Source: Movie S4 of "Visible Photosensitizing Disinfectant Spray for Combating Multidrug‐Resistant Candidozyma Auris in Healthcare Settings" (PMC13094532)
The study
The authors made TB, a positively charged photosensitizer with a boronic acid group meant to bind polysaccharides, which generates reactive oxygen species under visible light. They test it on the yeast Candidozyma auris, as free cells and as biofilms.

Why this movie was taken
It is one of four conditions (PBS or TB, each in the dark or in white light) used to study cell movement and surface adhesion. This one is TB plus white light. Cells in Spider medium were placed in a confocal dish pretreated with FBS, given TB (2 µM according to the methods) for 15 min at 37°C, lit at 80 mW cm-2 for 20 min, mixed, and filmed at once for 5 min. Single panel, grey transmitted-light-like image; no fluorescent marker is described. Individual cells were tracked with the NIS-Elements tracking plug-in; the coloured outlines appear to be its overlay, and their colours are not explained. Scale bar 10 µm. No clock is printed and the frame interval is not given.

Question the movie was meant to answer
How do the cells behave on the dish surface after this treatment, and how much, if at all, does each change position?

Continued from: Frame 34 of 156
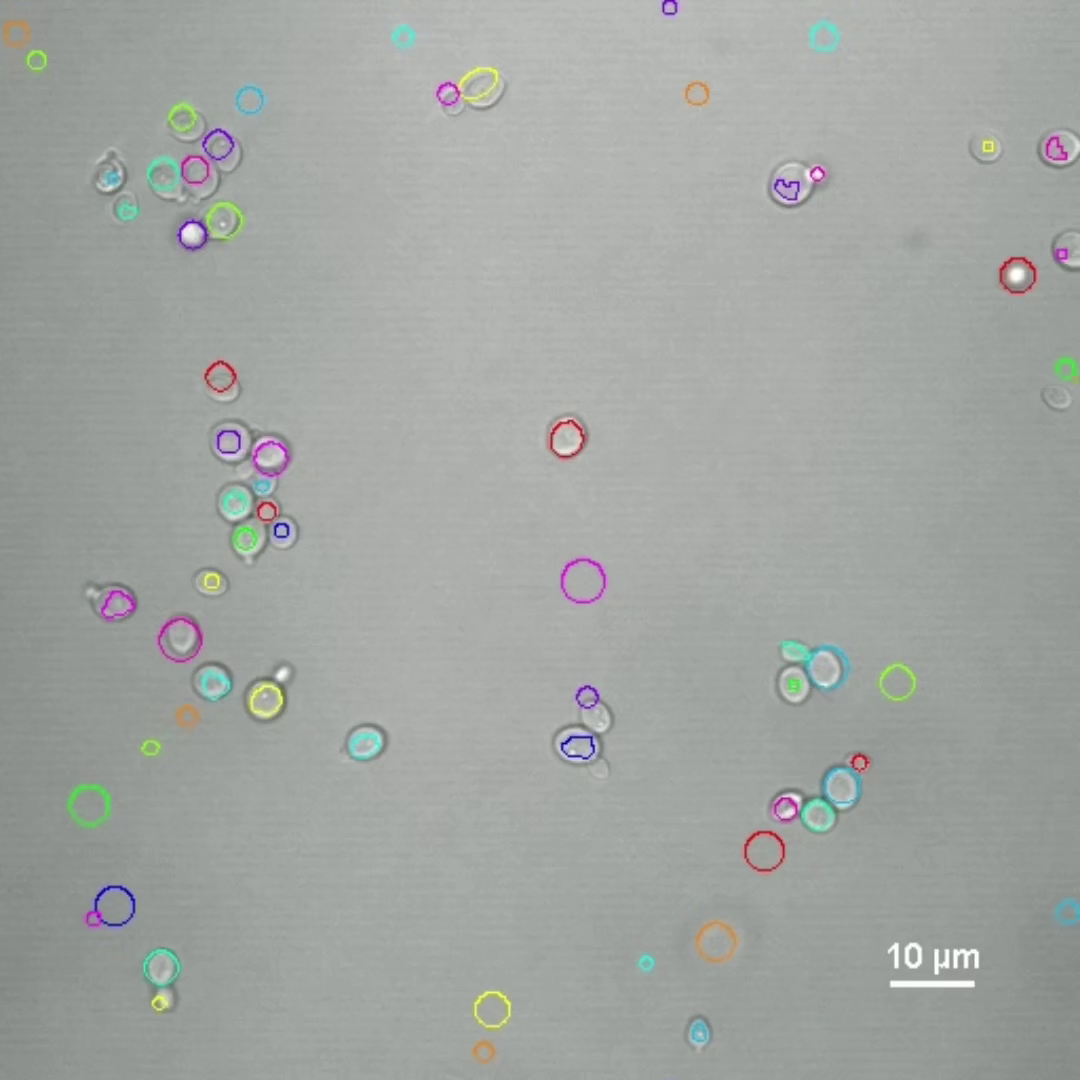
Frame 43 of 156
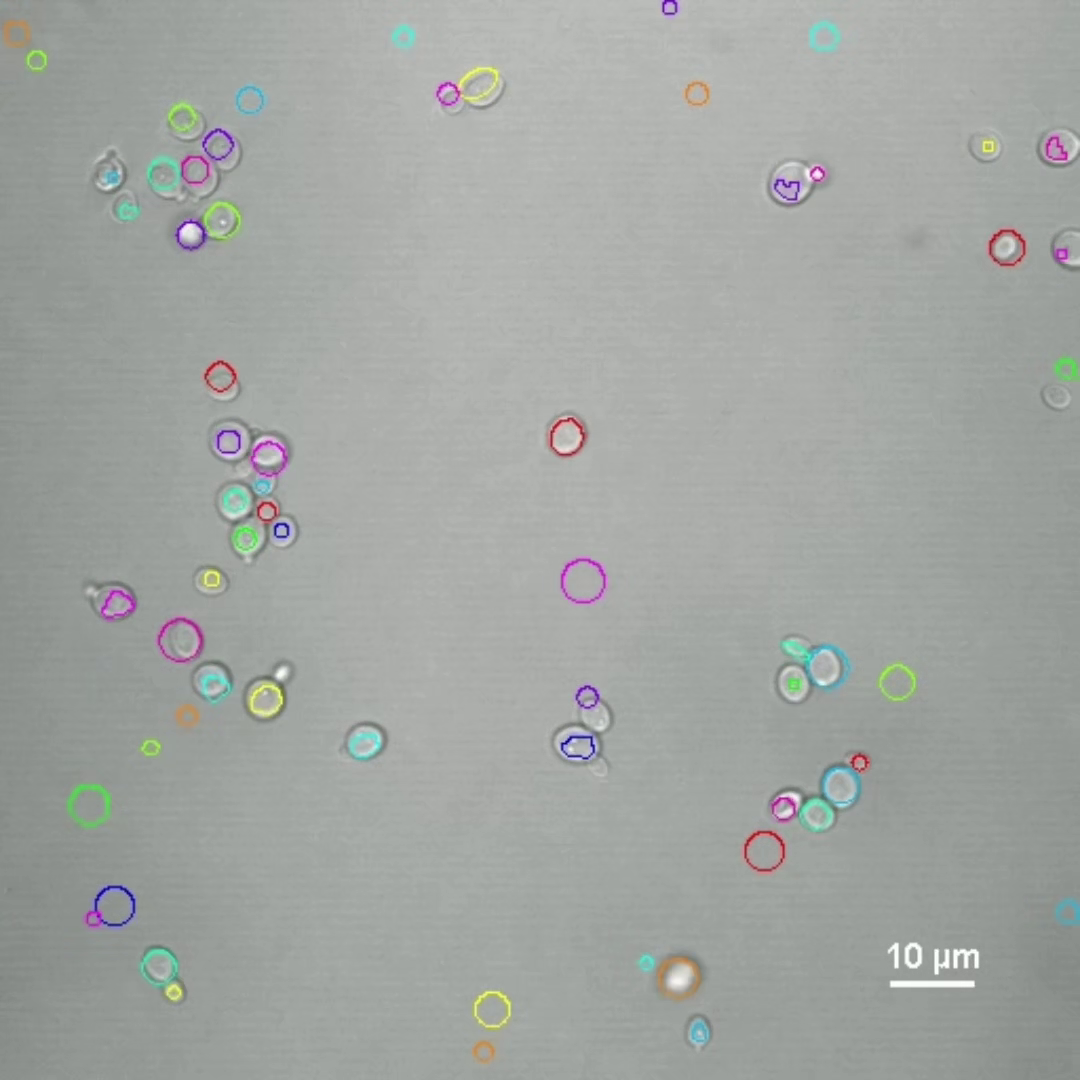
The late settlers remain mobile even as they reach the plane of the attached yeast. The unattached cell near the field edge, bright and defocused before, moves slightly and then about 3 µm in one update while its wall outline sharpens, so reaching focus does not yet mean sticking. A second yeast, at first only a vague shadow, brightens and drifts about 6 µm over two similar steps in the same direction, consistent with sinking. The two travel in roughly opposite directions across the field, which argues against one uniform current; Brownian motion or flow that varies with place and height would fit.

In one isolated pair, the small partner swings by about 1.5–2 µm while the larger cell hardly moves. It is probably a bud still joined to its mother, pivoting around a held cell.

Elsewhere, single cells and clusters move no more than about half a micrometre. No anchored cell detaches, so any treatment-induced loosening is still not visible.

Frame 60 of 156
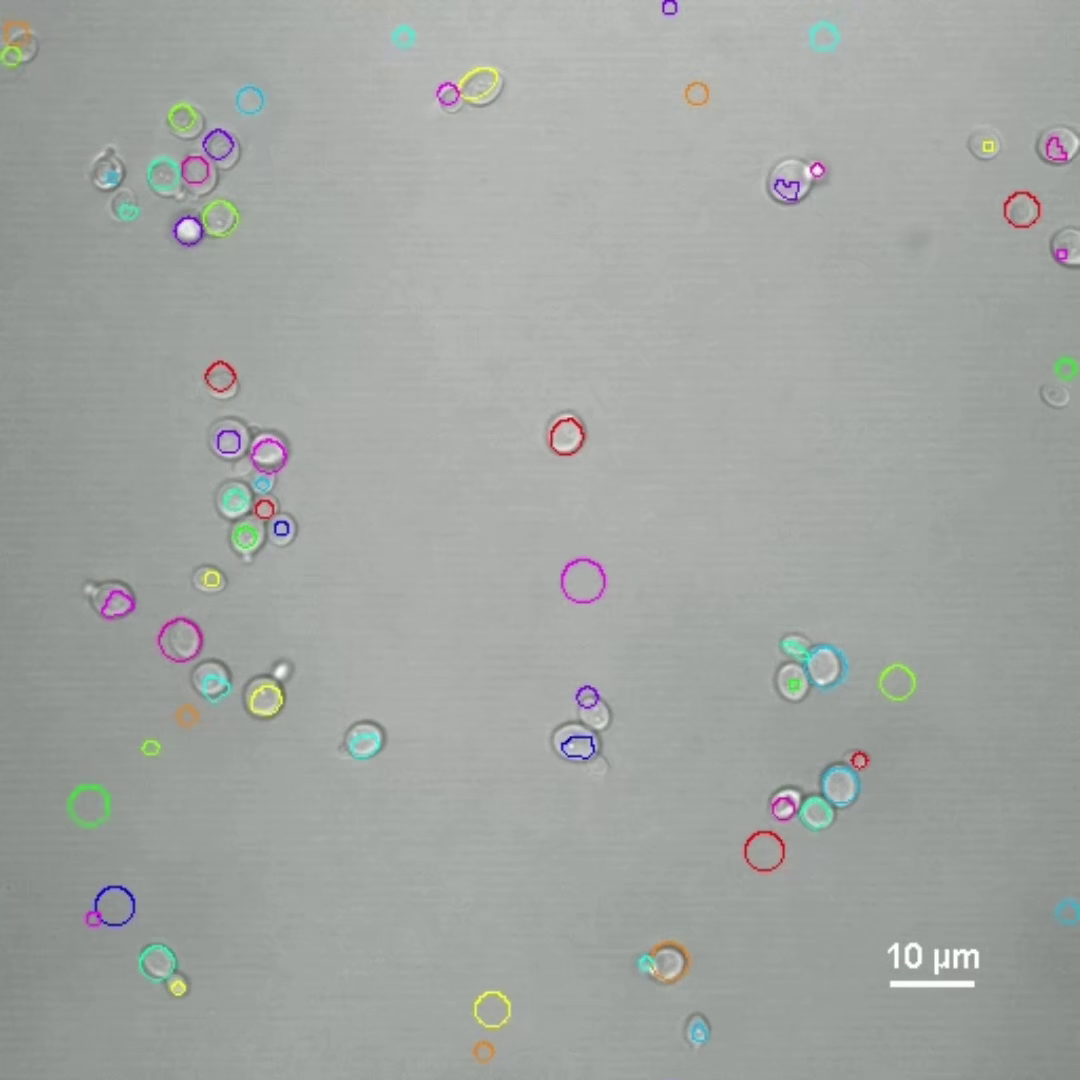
More suspended yeast keep coming down, and they differ in how soon they stop. The bright, defocused cell that had been drifting shifts about 2 µm, gains a sharp wall outline, and reveals a small body pressed to its side, probably a bud turned into view. It then holds its place through several updates, so contact with the glass is likely, though firm adhesion is not proven.

The unattached yeast near the field edge wanders longer: it moves almost 5 µm in three successive steps of 1–2 µm in roughly one direction, although it already had a wall outline. Then it loses its brightness, takes on the low contrast of the settled cells, and stays where it is at the last update. It had evidently been close to the surface without being held, and has probably just been caught.

Another yeast descends into a corner, first as a blur, then bright, then outlined, shifting a few micrometres on the way.

The earlier occupants share only a slight common displacement of about a third of a micrometre, probably stage drift. Singles, buds and clusters otherwise stay anchored, and none detaches.

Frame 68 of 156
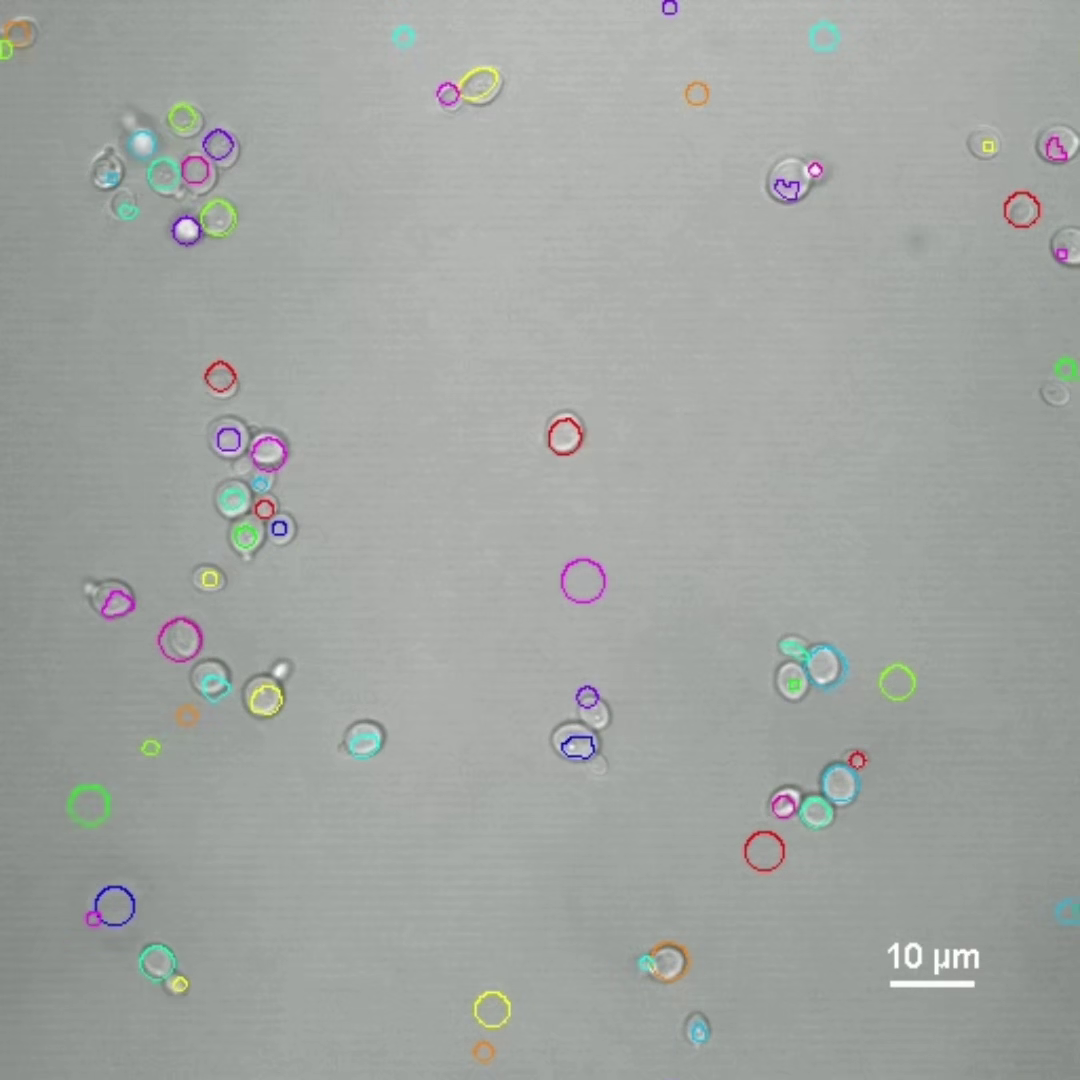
Another yeast is settling out of the medium, this time at the edge of the upper cluster. It comes in as a faint haze that slides about 7 µm in one update, then moves 2–3 µm at the next and appears as a bright, still defocused body beside the cell with the pointed bud. A dim projection on its far side is probably a bud or joined partner at another height. The first step is too long for Brownian motion alone in about eight seconds, so a slow current probably carries cells while they are high, and lets go of them as they near the glass. The cluster does not shift as the cell arrives, and contact is not yet shown.

The recent arrival in the corner moves another 1–1.5 µm while in focus, so it has reached the glass region without being firmly held. The other settled cells show only a common shift of about a quarter of a micrometre, probably stage drift, and none detaches. The formerly pivoting cluster cell stays put yet remains bright, so it is probably propped above the focal plane against its neighbours, though different optical density is possible.

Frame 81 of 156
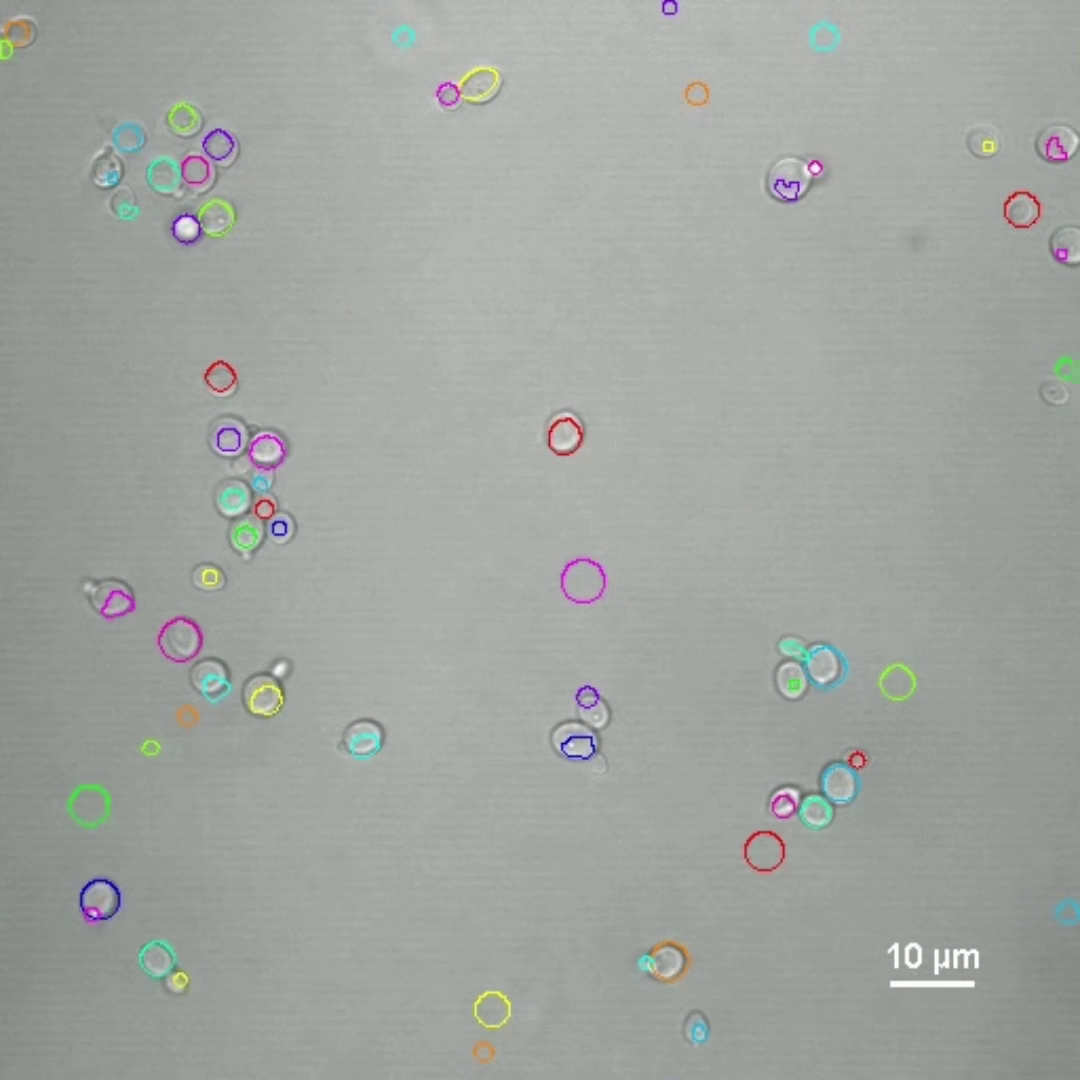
Two more suspended yeast are joining the surface layer. The one arriving at the upper cluster loses its bright, defocused look and gains a faint wall outline as it moves about 1.5–2 µm. It then steps about 1.5 µm away from the cell with the pointed bud and comes back by nearly the same amount. It has probably sunk into the focal plane, where it still wanders by Brownian motion. A visible gap remains, so cell–cell adhesion is not shown.

The other yeast comes in near an anchored budded pair, first as a blurred body where no cell was clear before. It sharpens while moving about 2 µm, then another 1–1.5 µm in a different direction. A small bright body first overlaps it, then lies at its edge and stays with it, suggesting a bud swinging sideways as mother and bud tumble. Once the cell is near the glass, the turning path fits Brownian motion better than a steady current.

The corner arrival now nearly holds position, as do the earlier settlers, so they may have been caught. Beyond slight shared drift, established singles and clusters stay put, with no detachment visible.

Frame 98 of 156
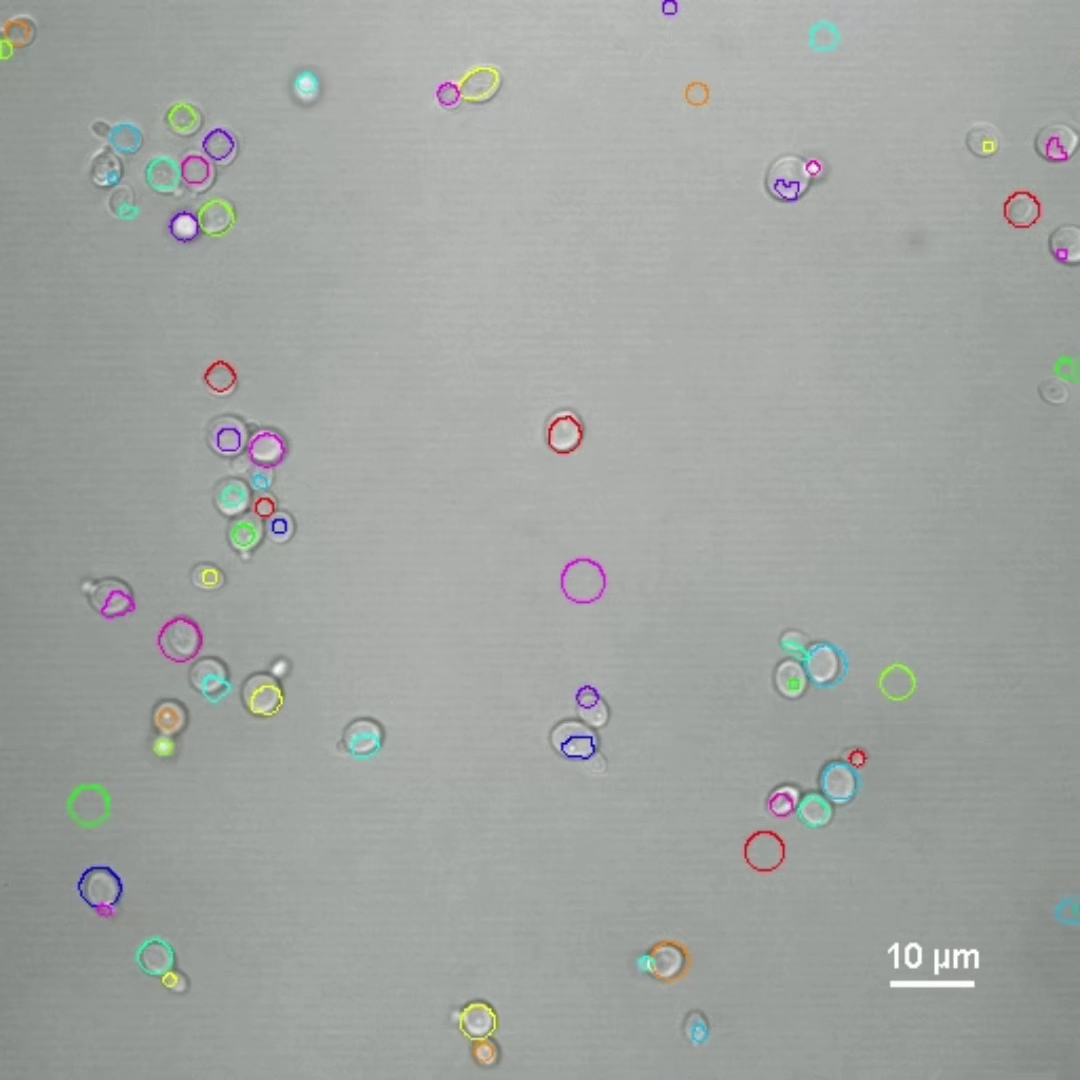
Three more suspended yeast rain down almost together, showing that the medium still supplies new cells well into the recording. Two, one beside the large budded cell and the single cell caught next to it, the other near the field edge, pass from faint haze to a bright, defocused body to a sharp wall outline while moving about 3–5 µm sideways. Each also reveals a smaller body that comes into view as it settles, probably a bud or joined partner as the pair tumbles. The third enters above the open area beside the upper cluster, drifts about 13 µm in all, and is still defocused, so it has not reached the plane of the settled cells.

All three drift the same way while they are high, farther than Brownian motion should take them, and each slows as it brightens. A slow current in the medium, weakest close to the glass, fits this well.

A budded yeast, apparently the one that recently tumbled in beside the anchored pair, jumps about 1.3 µm as its bud swings around it, then stays put, so it may only now have been caught. Older occupants show just slight shared drift, none detaches, and the only other movement is a small tilt of the late-landed partner in the three-cell group.

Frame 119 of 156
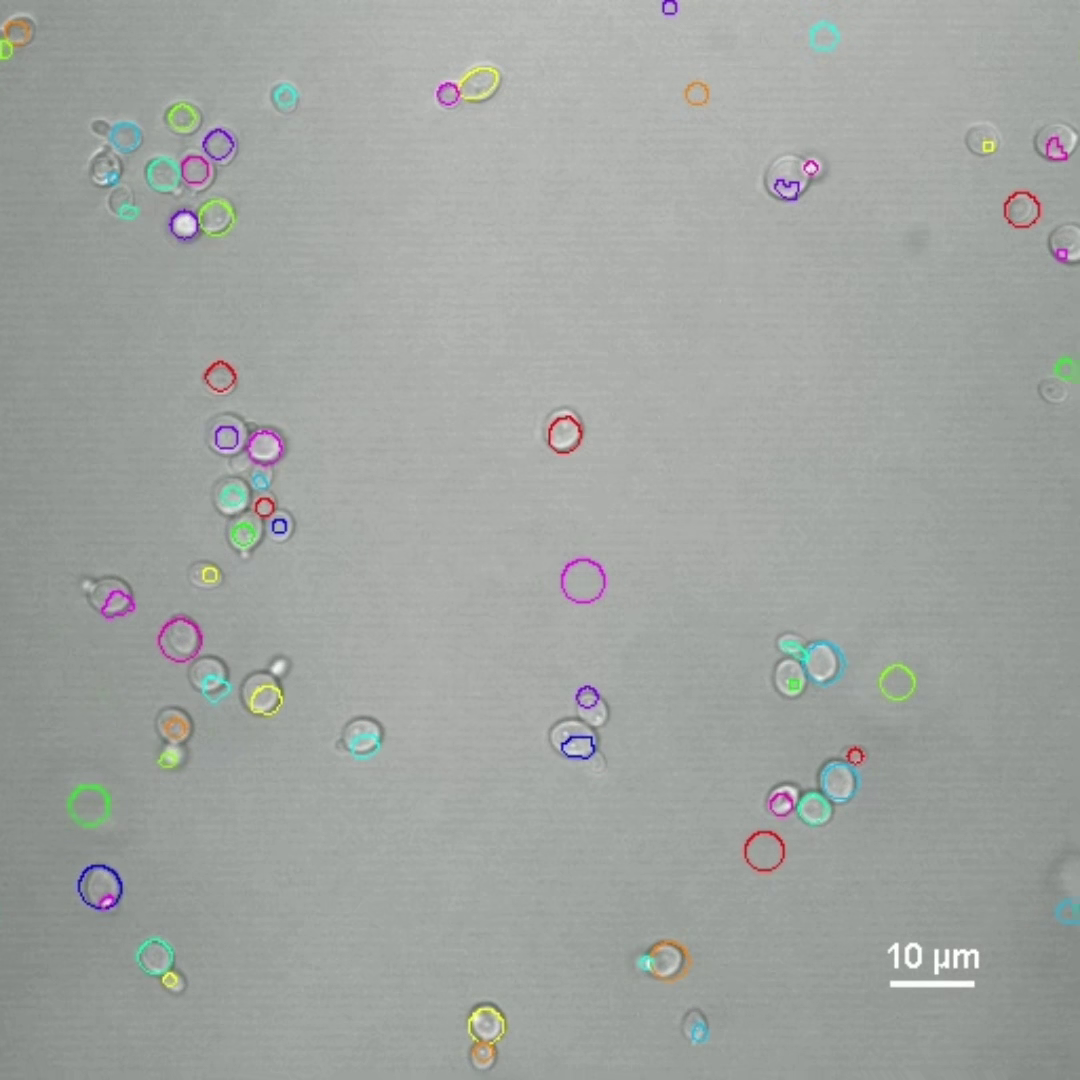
More suspended yeast reach the surface layer and stop, while others still ride a current above them. The cell still defocused near the upper cluster moves almost 3 µm toward it while turning, gains a wall outline, then holds through the later updates, so it has probably landed.

A budded pair beside the large budded cell, a recent settler, shifts about 1.5 µm as one unit, then stays put as its small member dims and gains an outline. In the budded group at the lower field edge, the larger cell rolls about 1 µm around its nearly still partner and its small side bud drops from view. Elsewhere a small body swings onto its mother's profile, probably a bud tilting above or below her. Such pivoting suggests partial restraint before firm hold.

Meanwhile two very faint, far-out-of-focus shadows, one on each side of the field, slide the same way by about 13–20 µm per update. They are probably cells high in the medium, and such steps are several times what Brownian motion allows, so the current has probably strengthened or reaches faster layers above. A blurred cell also enters at the edge. Longer-settled cells show only slight shared drift, and none detaches.

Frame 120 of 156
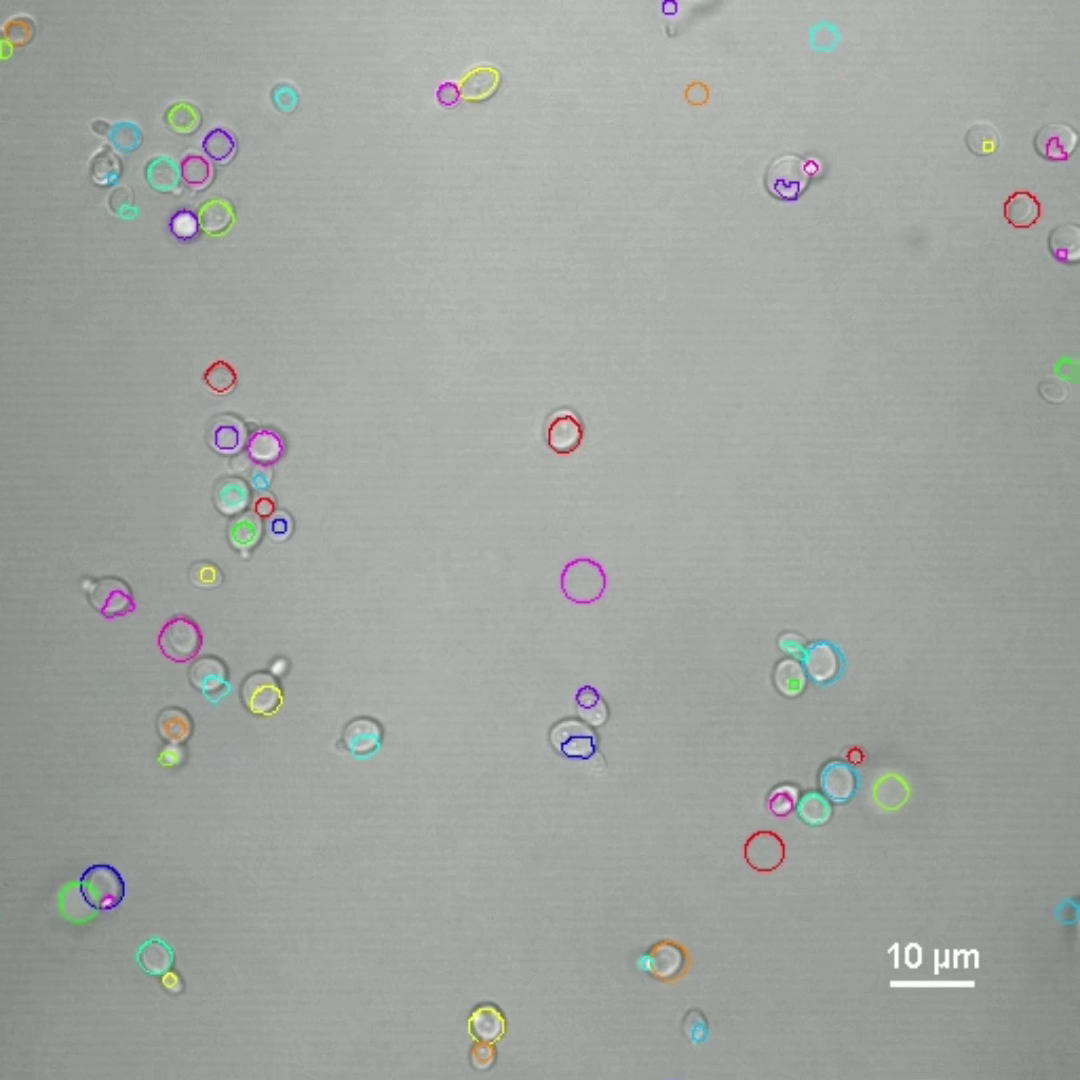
The current brings two high-riding yeast down into view over a surface layer that stays put. In one update, the two faint shadows that had been sliding across the field move about 11–13 µm farther in the same direction and become distinct cells. One is now a pale, defocused body a few micrometres from the lower chain of cells. The other is a darker blur beside the single settled yeast in the lower corner, overlapping its edge in projection, so it probably lies at another height rather than touching it. At the upper field edge, a compact dark speck and a shadowy streak also enter, the streak perhaps a cell still partly outside the field.

The blurred cell at the right-hand edge slides about 5 µm the same way and largely leaves the field. It had never settled, so this is not detachment. The long ring jumps beside two of the arrivals start from places with no visible cell and do not measure travel.

Settled singles, pairs and clusters hold position to within about a quarter of a micrometre. Whether the newcomers can attach after TB and light is still open.

